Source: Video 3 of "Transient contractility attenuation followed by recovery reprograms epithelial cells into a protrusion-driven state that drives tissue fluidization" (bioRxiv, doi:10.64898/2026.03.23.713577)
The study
The authors treat MDCK (dog kidney epithelial) cells with blebbistatin, a myosin II inhibitor that lowers contractility, for 16 h, wash it out, allow 4 h recovery and reseed the cells. Controls receive DMSO and the same washout. They then compare cell shape, mechanics, ERK signalling and movement.

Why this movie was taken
It records movement inside confluent monolayers, with no free edge opened. Left: DMSO washout. Right: blebbistatin washout. Cells were seeded near confluence on collagen-coated glass and cultured about 24 h before confocal imaging (20x objective). Grey: nuclei (probably the nuclear ERK biosensor EKAREV-NLS, used here as a nuclear label). Colour overlay: computed optical flow, not a stain; hue gives direction of motion and brightness gives speed. The colour wheel is not shown in the frames. White arrows: presumably local velocity vectors. Images every 5 min; printed clock 0 to 600 min. Scale bar 200 µm.

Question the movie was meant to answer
How do cells move within a confluent monolayer over 10 h in each condition, in speed, direction and spatial coordination?

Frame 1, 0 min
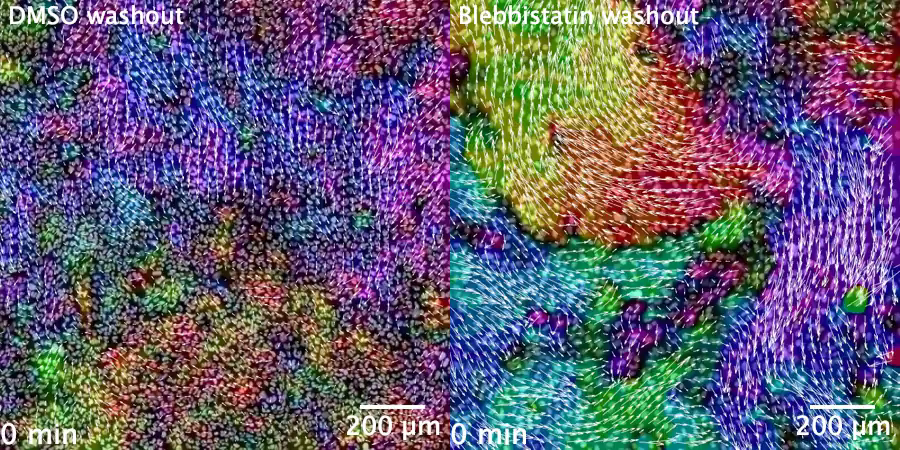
These MDCK cells form a continuous epithelial sheet on collagen. In such sheets, cells are known to crawl on integrin adhesions using actin-driven protrusions tucked beneath their neighbours, while E-cadherin junctions coupled to actomyosin transmit pulling forces and help align polarity. Crowding normally slows this movement towards a jammed state. With no free edge to invade, any large-scale flow must arise within the sheet. Blebbistatin was removed more than a day ago, so the experiment asks whether a past period of low contractility leaves a lasting change in motility.

The two monolayers already differ. Control cells are tightly packed and slow: their vectors are short, yet broad regions share weak headings. Upper and lower regions move partly towards each other, so stage drift cannot explain the whole bias. Previously inhibited cells move faster, in coherent streams spanning hundreds of micrometres, well beyond a single cell's reach, suggesting that neighbours coordinate their polarity. The arrowheads show that cells of a neighbouring stream descend and turn smoothly into the turning stream, so together they trace most of a clockwise swirl more than half a millimetre across. The turning stream meets an oppositely moving band across a narrow, slow border, where the headings run antiparallel, so cells there are probably shearing past one another. Their nuclei also look more widely spaced, so cell spreading or lower density could contribute to the fluidity. Persistence cannot be judged from one frame.

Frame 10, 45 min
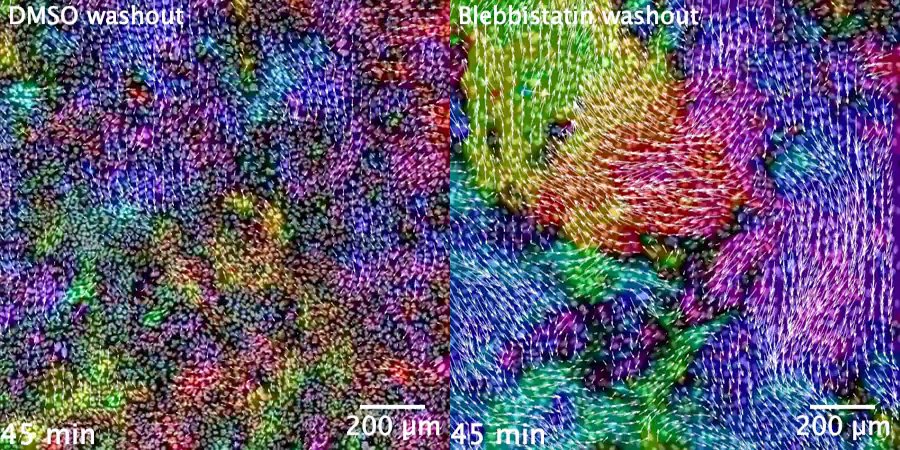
The previously inhibited cells hold their shared direction: the same turning stream and its large neighbouring stream persist for 45 min, so these are sustained movements rather than momentary fluctuations. Coordination is also spreading in places. Slower, mixed cells near the upper part of the neighbouring stream increasingly adopt its heading, and cells between the two streams begin to bridge them. Below the turning stream, the oppositely moving band shrinks and breaks up, so that shear boundary is being remodelled. Probably, junctional pulling and contact-guided protrusions realign cells at stream edges while front-rear polarity persists inside; polarity and forces are not imaged here.

Control cells stay slow but are not directionless. Single intervals are noisy, with small faster patches that come and go, yet upper cells keep one broad heading for the whole 45 min while lower cells keep a nearly opposite one and become better aligned by 40 min. Because the two regions hold different headings, uniform stage drift cannot explain the pattern. This crowded sheet probably creeps in large, weakly ordered regions beneath the jostling.

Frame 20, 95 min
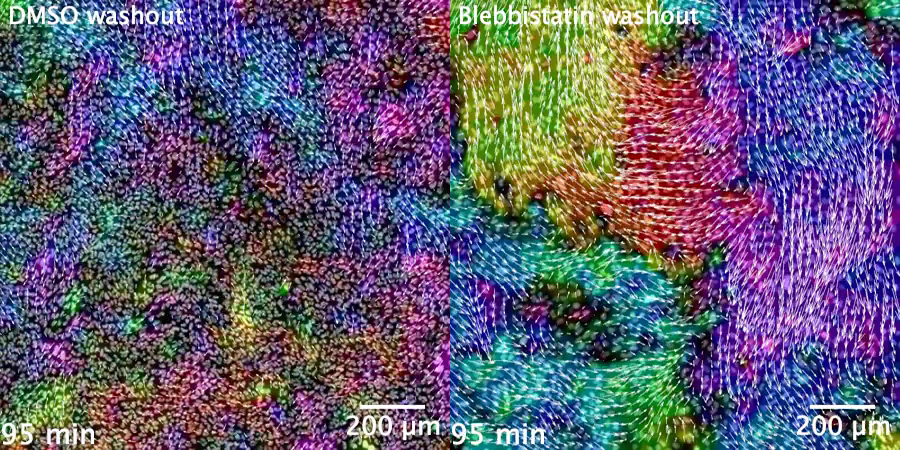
The previously inhibited cells keep moving in large, coherent groups, and they now recruit the slower cells between them. The turning stream survives another 50 min, and its neighbour becomes more uniform as mixed cells in its upper part align with it. The oppositely moving band below, which I had described as breaking up, instead rebuilds: it widens, and the disordered group beneath it shrinks to a small, slow patch as surrounding cells adopt nearly the band's heading. The shear boundary therefore persists while order grows on both sides, probably through polarity alignment across junctions. Cells descend in the neighbour, swing sideways into the turning stream and then climb, so the two streams remain parts of one clockwise swirl, still interrupted at its top. The band beneath runs against this swirl and meets the neighbour's lower part.

Control cells align more strongly near 55 min and lose this within 5 min. Most regions shift together, so that burst is probably slight stage movement. Beneath it, upper cells keep the same weak heading for the whole 95 min, with nuclei shifting roughly 10-20 µm in the first hour. Their crowded sheet therefore creeps slowly and persistently rather than merely jostling.

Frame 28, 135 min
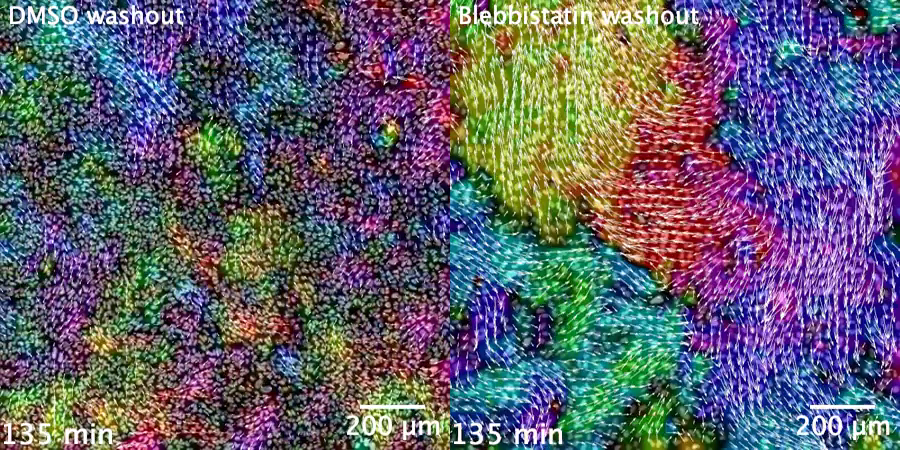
The previously inhibited cells sustain their collective flow and consolidate it. The turning stream survives another 40 min, and cells in its slow, ragged lower margin take up its heading, leaving a narrower shear boundary that has shifted slightly towards the opposing band. Within that band, the small slow patch is mobilised by about 110 min, but the cells pass through mixed headings before most realign. Meanwhile, the gradual turn into the neighbouring stream becomes more abrupt in its upper part, so order does not simply spread everywhere. Probably, each group reinforces its own polarity through junctional pulling while misaligned cells are entrained at its edges.

Control cells remain slow. A central group many cells wide keeps roughly one heading from 110 to 135 min, much the same as at 60-90 min, while the upper-left cells gradually veer. Slow regional headings therefore outlast the jostling of individual intervals. From 130 min, cells around one point move in sharply different directions, possibly around an extrusion or division, which the nuclei do not resolve.

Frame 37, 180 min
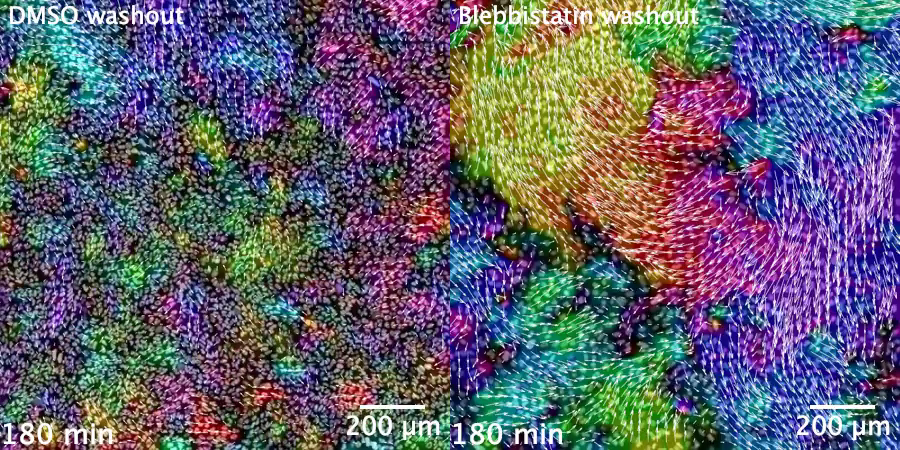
The previously inhibited cells keep their large streams, but the borders between streams lose order. The turning stream persists in its core for a third hour, while the narrow shear boundary below it becomes a wider, ragged zone of slow cells with mixed headings, clearest by 180 min. The opposing band, fairly uniform at 135 min, splits into differently directed groups, so the consolidation I described was temporary. At the top, a separately directed group grows between the turning stream and its neighbour. Its cells move across from one towards the other, so they close the clockwise swirl by about 175-180 min, although the two streams' border lower down becomes jagged. Probably, opposing tractions stall border cells and repeatedly reset their polarity, while cells inside a stream receive consistent cues from neighbours.

Control cells remain slow but not uncoordinated: the central group keeps a similar heading, with fluctuations, for about two hours, and upper-right cells recover strong alignment by 165-170 min after a lapse near 150 min. Around the mixed-direction spot, headings flip within 5–15 min and the disturbance fades by about 170 min, consistent with a local division or extrusion that the surrounding sheet absorbs.

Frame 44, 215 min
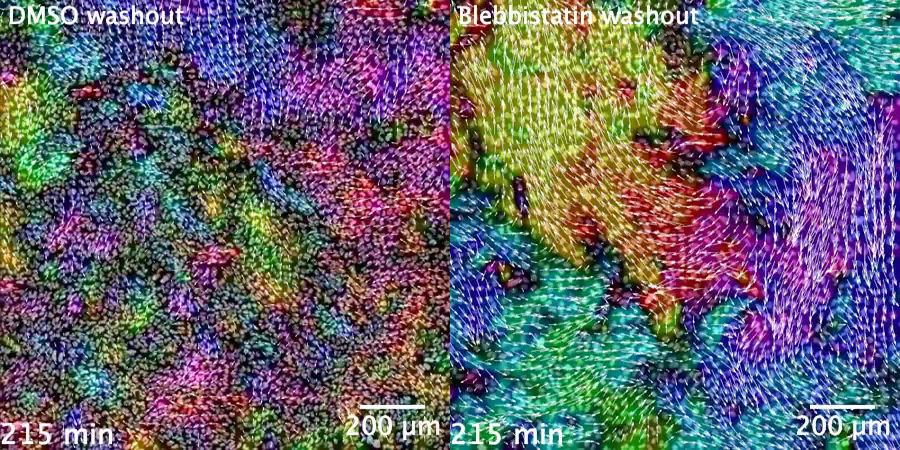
The previously inhibited cells rebuild coordination along one border while losing it along another. Below the turning stream, slow cells with mixed headings are recruited from about 190 min, and by 205 min the opposing band is again broad and fairly uniform, so the loss of border order I described was partly temporary. The band's headings now grade more smoothly into the lower part of the neighbouring stream. On the other flank, differently directed cells cut into the turning stream, the group bridging the top gives way to a slow, mixed zone, and the border becomes sharper and more jagged. Beyond that gap, the neighbour's uppermost cells veer from descending to moving away from the turning stream, so its own turn broadens. The turning stream's core persists beyond 3.5 h, though small patches inside it now deviate. Probably, cells at contested borders are repolarised by whichever neighbours pull more consistently.

Control cells remain slower, but upper-right cells stay strongly aligned to about 210 min on a heading they have largely kept from the start. Right-hand cells below them gradually change heading. The central group also persists, fluctuating. Neighbouring regions hold different headings, so this crowded sheet sustains weak, long-range coordination that drift alone cannot explain.

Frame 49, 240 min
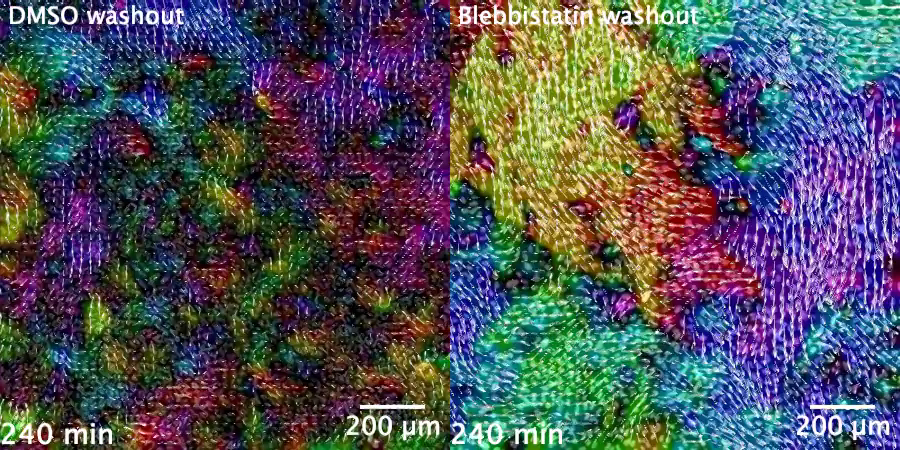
The previously inhibited cells keep their collective flow past 4 h, but their streams are being remodelled at the edges and, increasingly, from within. The turning stream holds its heading, yet small groups inside its upper flank deviate from about 230 min, and by 240 min some move against their neighbours, probably because local divisions, extrusions or polarity flips disrupt alignment. Across that flank, the neighbouring stream becomes more uniform as the wedge of differently directed cells shrinks to fragments. The opposing band still grades smoothly into this stream, while slow, mixed cells widen parts of the shear boundary again, so order there keeps cycling rather than simply consolidating.

Control cells remain slow. Their broad upper alignment loosens from about 220 min, but upper-right cells recover their old heading by 230 min, the central group persists weakly to 235 min, and left-edge cells increasingly share a new heading. A spot a few cells wide changes heading repeatedly from 220 min, resembling the earlier local disturbance. At 240 min the control nuclei abruptly dim and blur, probably from focus loss, so the apparent change in flow there should not be read as cell behaviour.

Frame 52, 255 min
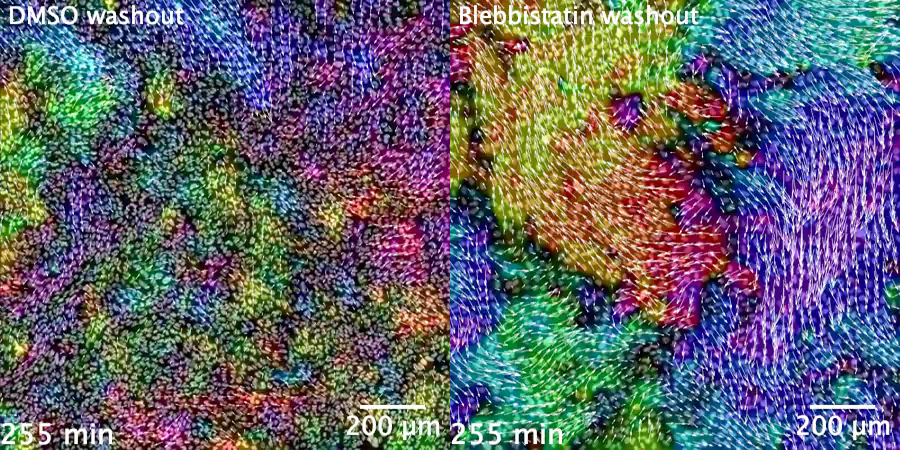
The previously inhibited cells keep their large streams, but the turning stream and its neighbour become more sharply separated. At 240 min, cells at the turning stream's lower tip graded through intermediate headings into the neighbour. By 255 min most of that bridge is lost, and differently directed groups meet there across a jagged, slower edge. Probably, the intermediate cells were repolarised by one side or the other as opposing junctional pulls competed. Inside the turning stream's upper flank, a contrary group several cells wide keeps its heading for the whole 15 min, so it looks more like a small cooperating cluster than a single brief division. The opposing band persists, with a slow, mixed zone where it nears the neighbour.

Control nuclei are sharp and densely packed again from 245 min, supporting focus loss at 240 min. Their motion remains weak, but upper-right and left-edge regions resume the headings they held before the focus loss, so slow regional coordination continues beneath shorter-lived local changes. A somewhat faster aligned group appears at the top by 255 min.

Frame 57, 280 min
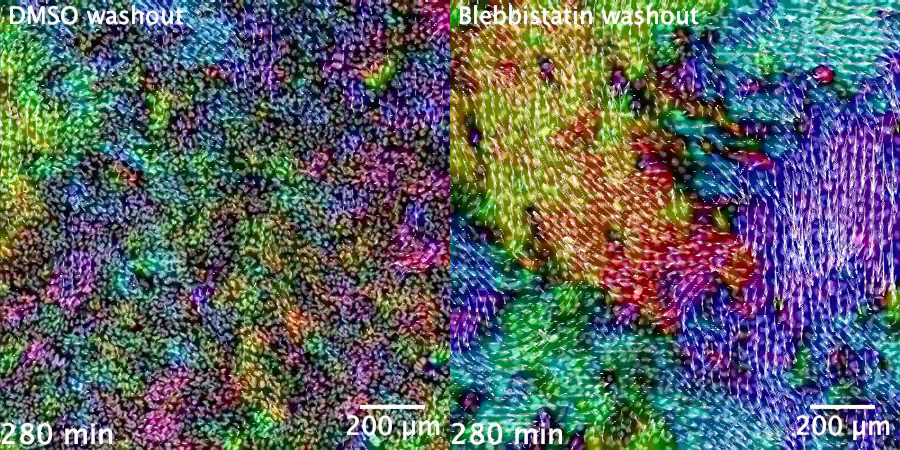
The previously inhibited cells keep their large streams, but the turning stream loses ground along its upper flank. The contrary group I described as a small cooperating cluster breaks into scattered patches by 265-270 min, and by 280 min a wider belt of slow, mixed cells, some with the neighbour's heading, occupies that flank. Probably, weakened alignment there lets competing pulls from both streams repolarise cells. At the lower tip, by contrast, intermediate headings again bridge towards the neighbour by 275-280 min, so the loss of that bridge was temporary. Below the stream, part of the slow shear zone narrows as cells join the opposing band.

Control cells remain slow and crowded. The upper-left group holds its heading for the full 25 min, while the faster group at the top fades. Near the upper right, a streak of cells briefly moves together at 265-275 min, then largely subsides, as expected for a local disturbance absorbed by a confined sheet; its trigger is not resolved.

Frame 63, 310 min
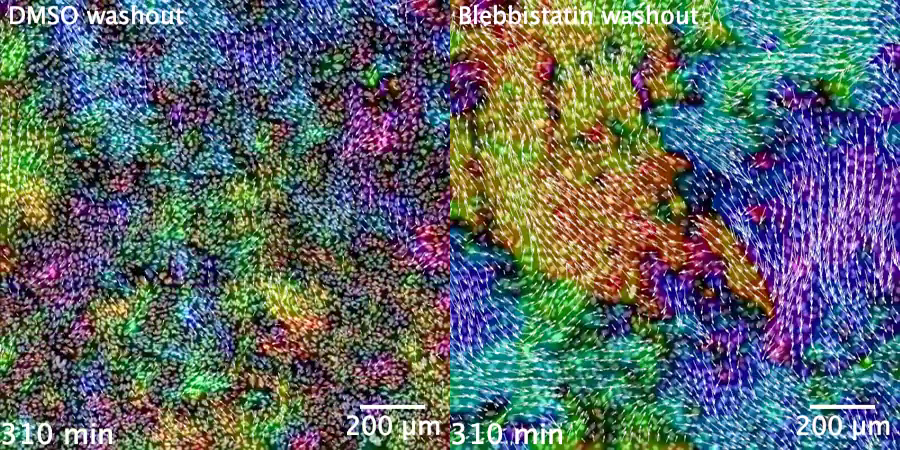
The previously inhibited cells resolve the mixed belt between the turning stream and its neighbour. From about 290 min the belt's slow cells are recruited, and by 310 min most share a heading that grades into the neighbour, leaving a sharper border. At the turning stream's lower end, the bridge of intermediate headings is lost again by 300 min. A differently directed group cuts in beneath, leaving a tongue several cells wide that lengthens along the neighbour, with nearly opposite motion across its edge. The tongue grows backwards: its cells crawl towards the parent stream while its trailing tip extends the other way, roughly 100 µm in 30 min. Crawling cannot move the tip in that direction, so cells behind it must be switching heading one after another. In migrating MDCK sheets, a front cell that pulls on its follower is thought to polarise it after a delay, sending velocity waves rearwards [PMC5990758]; the same could happen here. Contrary patches also spread within the stream's upper part, while the opposing band becomes more uniform.

Control cells stay slow and crowded. The left-edge group keeps a broadly similar heading throughout, and upper-left cells align weakly from 305 min, but a central streak at 300 min largely fades within 5 min. Weak coordination persists in places without developing into fast streams.

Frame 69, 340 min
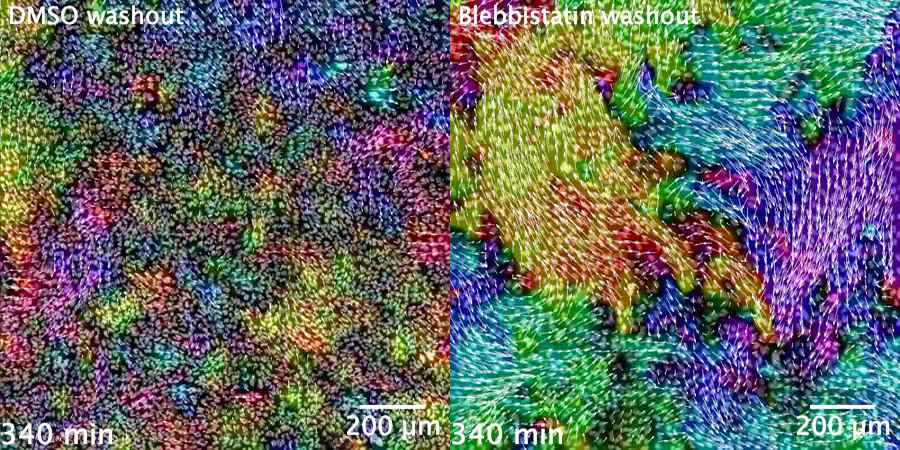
The previously inhibited cells smooth the interior of the turning stream while disorder persists at its lower end. Most contrary patches within the stream are absorbed by 330-340 min, so their spread was temporary, probably because aligned neighbours pull the strays back into step. Along the upper flank, the stream yields ground: the neighbour's cells reach further in, and headings there now grade between the two. The tongue's trailing tip falters at 325-330 min, then reaches some tens of micrometres further back by 340 min, while differently directed cells make its leading base ragged. Its recruitment of followers has therefore slowed rather than stopped. Below it, a newly directed group appears around 320-330 min and breaks into slow, mixed patches by 340 min. Probably, competing pulls where the streams meet keep resetting polarity.

Control cells stay slow and crowded. The left-edge group broadly keeps its heading, but upper-left alignment fluctuates and largely fades by 340 min. A brief, widespread bias at 315 min could be stage drift. Near the upper left, a spot a few cells wide repeatedly changes heading, possibly around a division or extrusion.

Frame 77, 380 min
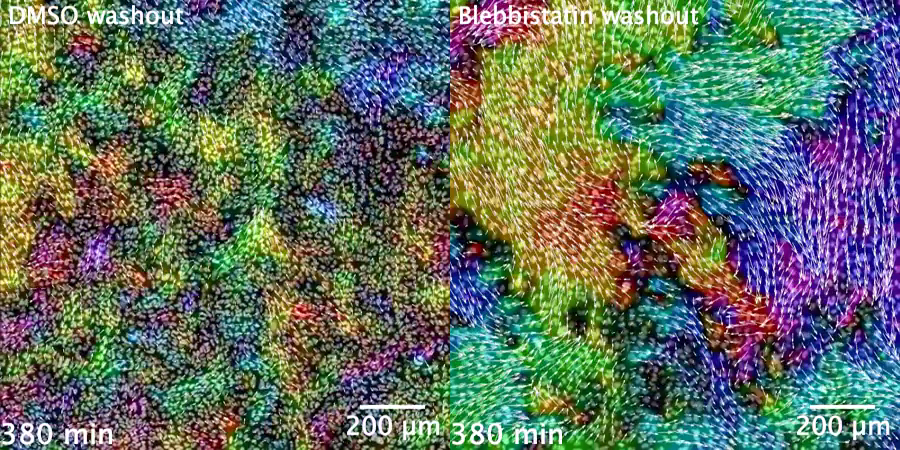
The previously inhibited cells nearly pinch the tongue off from its parent stream, yet it keeps moving as a cooperating group. From about 355 min, slow and differently directed cells occupy its base, the leading end that feeds the parent, and by 375-380 min headings there change sharply around a small patch, perhaps a local swirl. The trailing tip grows little, but its surroundings reorganise. By 365-375 min, headings run from the descending neighbour, sideways around the tip, into the tongue, so the nearly opposite motion I described at 310 min is replaced there by a U-turn. Probably, cells at the foot of the neighbour are drawn around behind the tongue's followers. Along the upper flank, much of the slow gap closes after 365 min, giving a more continuous turn from the climbing stream over into the neighbour; this tightens the clockwise swirl. A slow, mixed zone persists below the tongue.

Control cells remain slow and crowded. The left-edge group still broadly holds its heading, and a central streak lasts about 10 min. Weak alignment at the upper right strengthens from 365 min, now on a changed heading, so coordination persists without sustained fast flow.

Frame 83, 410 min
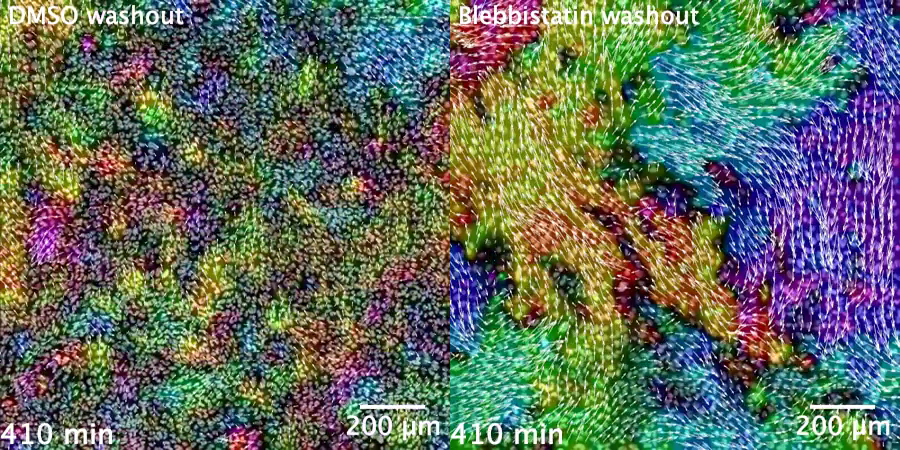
The previously inhibited cells reverse the pinching-off of the tongue, so its near-isolation at 380 min was temporary. The slow, misdirected cells at its base are gradually recruited. The tongue broadens from about 395 min, and by 405-410 min its heading runs almost continuously into the turning stream, with only a thin slow seam left. Its trailing tip also extends backwards again, by roughly 100 µm over the 30 min. The U-turn there narrows but survives, while headings change steeply against the neighbour along the tongue's flank. Probably, once the base realigns, junctional pulling from the parent stream ahead reinforces the tongue's polarity and lets it recruit more followers. Along the upper flank a slow gap reopens around 385-400 min, then partly closes through graded headings. A slow pocket forms inside the stream's lower margin by 405 min, while the mixed zone below the tongue persists but narrows.

Control cells remain slow and crowded. The left-edge group weakens and shrinks, while the upper-right alignment lasts throughout, though weakly. In the close-up, one small group holds its heading for about 20 min, then fades as adjacent cells take up a similar heading, so weak coordination moves between neighbours without growing into a stream.

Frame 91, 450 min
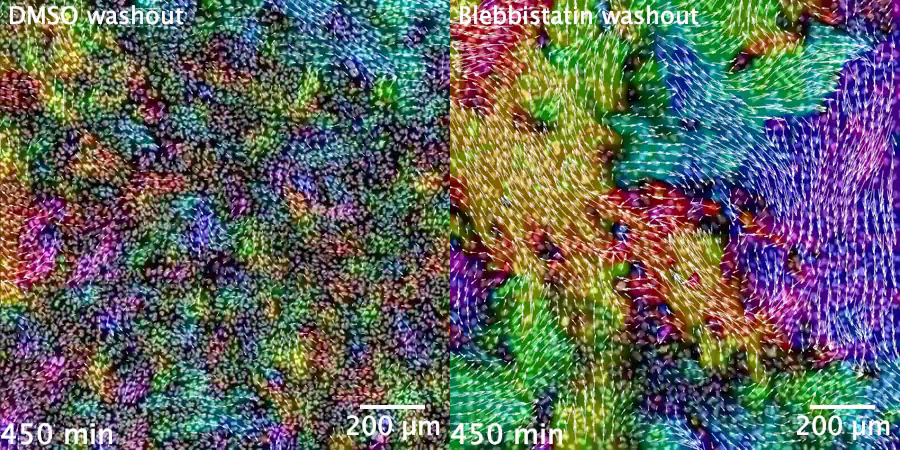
The previously inhibited cells rebuild the tongue's link to its parent stream after a setback. Slow, differently directed cells widen the seam at its base at about 415-430 min, but by 445-450 min many have realigned, leaving a broad, graded connection with small contrary patches. The slow pocket in the parent stream's lower margin is also recruited by about 430 min. Probably, aligned neighbours overcome local misalignment through junctional pulling. Elsewhere order is lost: along the upper flank, the graded turn gives way to a steeper, slow-edged border by 445-450 min, and a differently directed wedge cuts into the neighbour's upper part at 450 min. The opposing band changes heading near the shear boundary from about 435 min and breaks up, while slow, mixed cells persist below the tongue.

Control cells remain slow and crowded. One small central group broadly keeps its heading for about 25 min, and a larger one beside it strengthens briefly around 430 min; both fade by 445 min. The left-edge group persists at moderate order and veers by 450 min, while the upper-left and upper-right groups keep their alignment.

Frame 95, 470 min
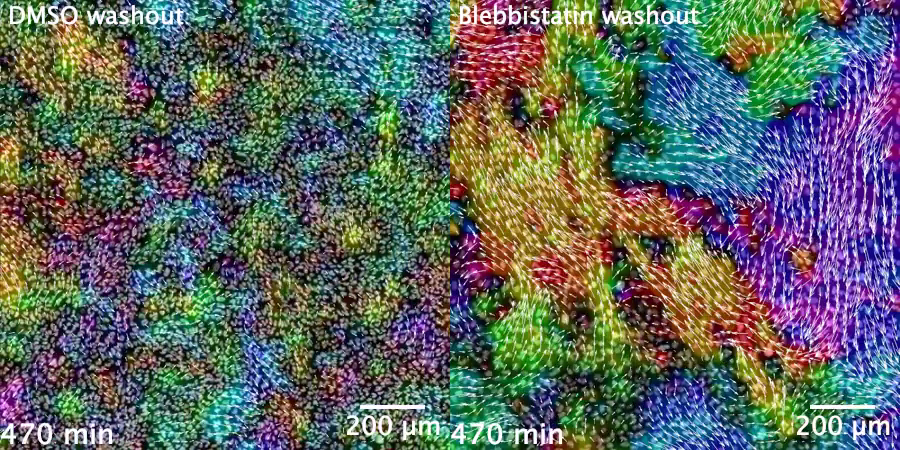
The previously inhibited cells consolidate the tongue while the ground around it stays contested. Most contrary patches in its core realign by 465-470 min, and its trailing tip extends backwards by several tens of micrometres as a narrow finger whose cells head into the tongue. Its link to the parent stream survives but splits around a small pocket of slow cells at the base; the strand beside the neighbour becomes more uniform by 470 min. Probably, junctional pulling from aligned cells ahead steadies polarity and helps recruit followers at the rear. Below the tongue, slow cells repeatedly adopt a shared heading, lose it and regain it by 470 min, while the opposing band shrinks further into slow, mixed cells. The neighbour reclaims part of the contrary wedge, but the parent stream's upper part fragments as a separate group at the upper left expands.

Control cells remain slow and crowded. The left-edge group veers at 450 and 460 min, then turns back and tightens by 465-470 min, whereas the weak upper-right alignment persists.

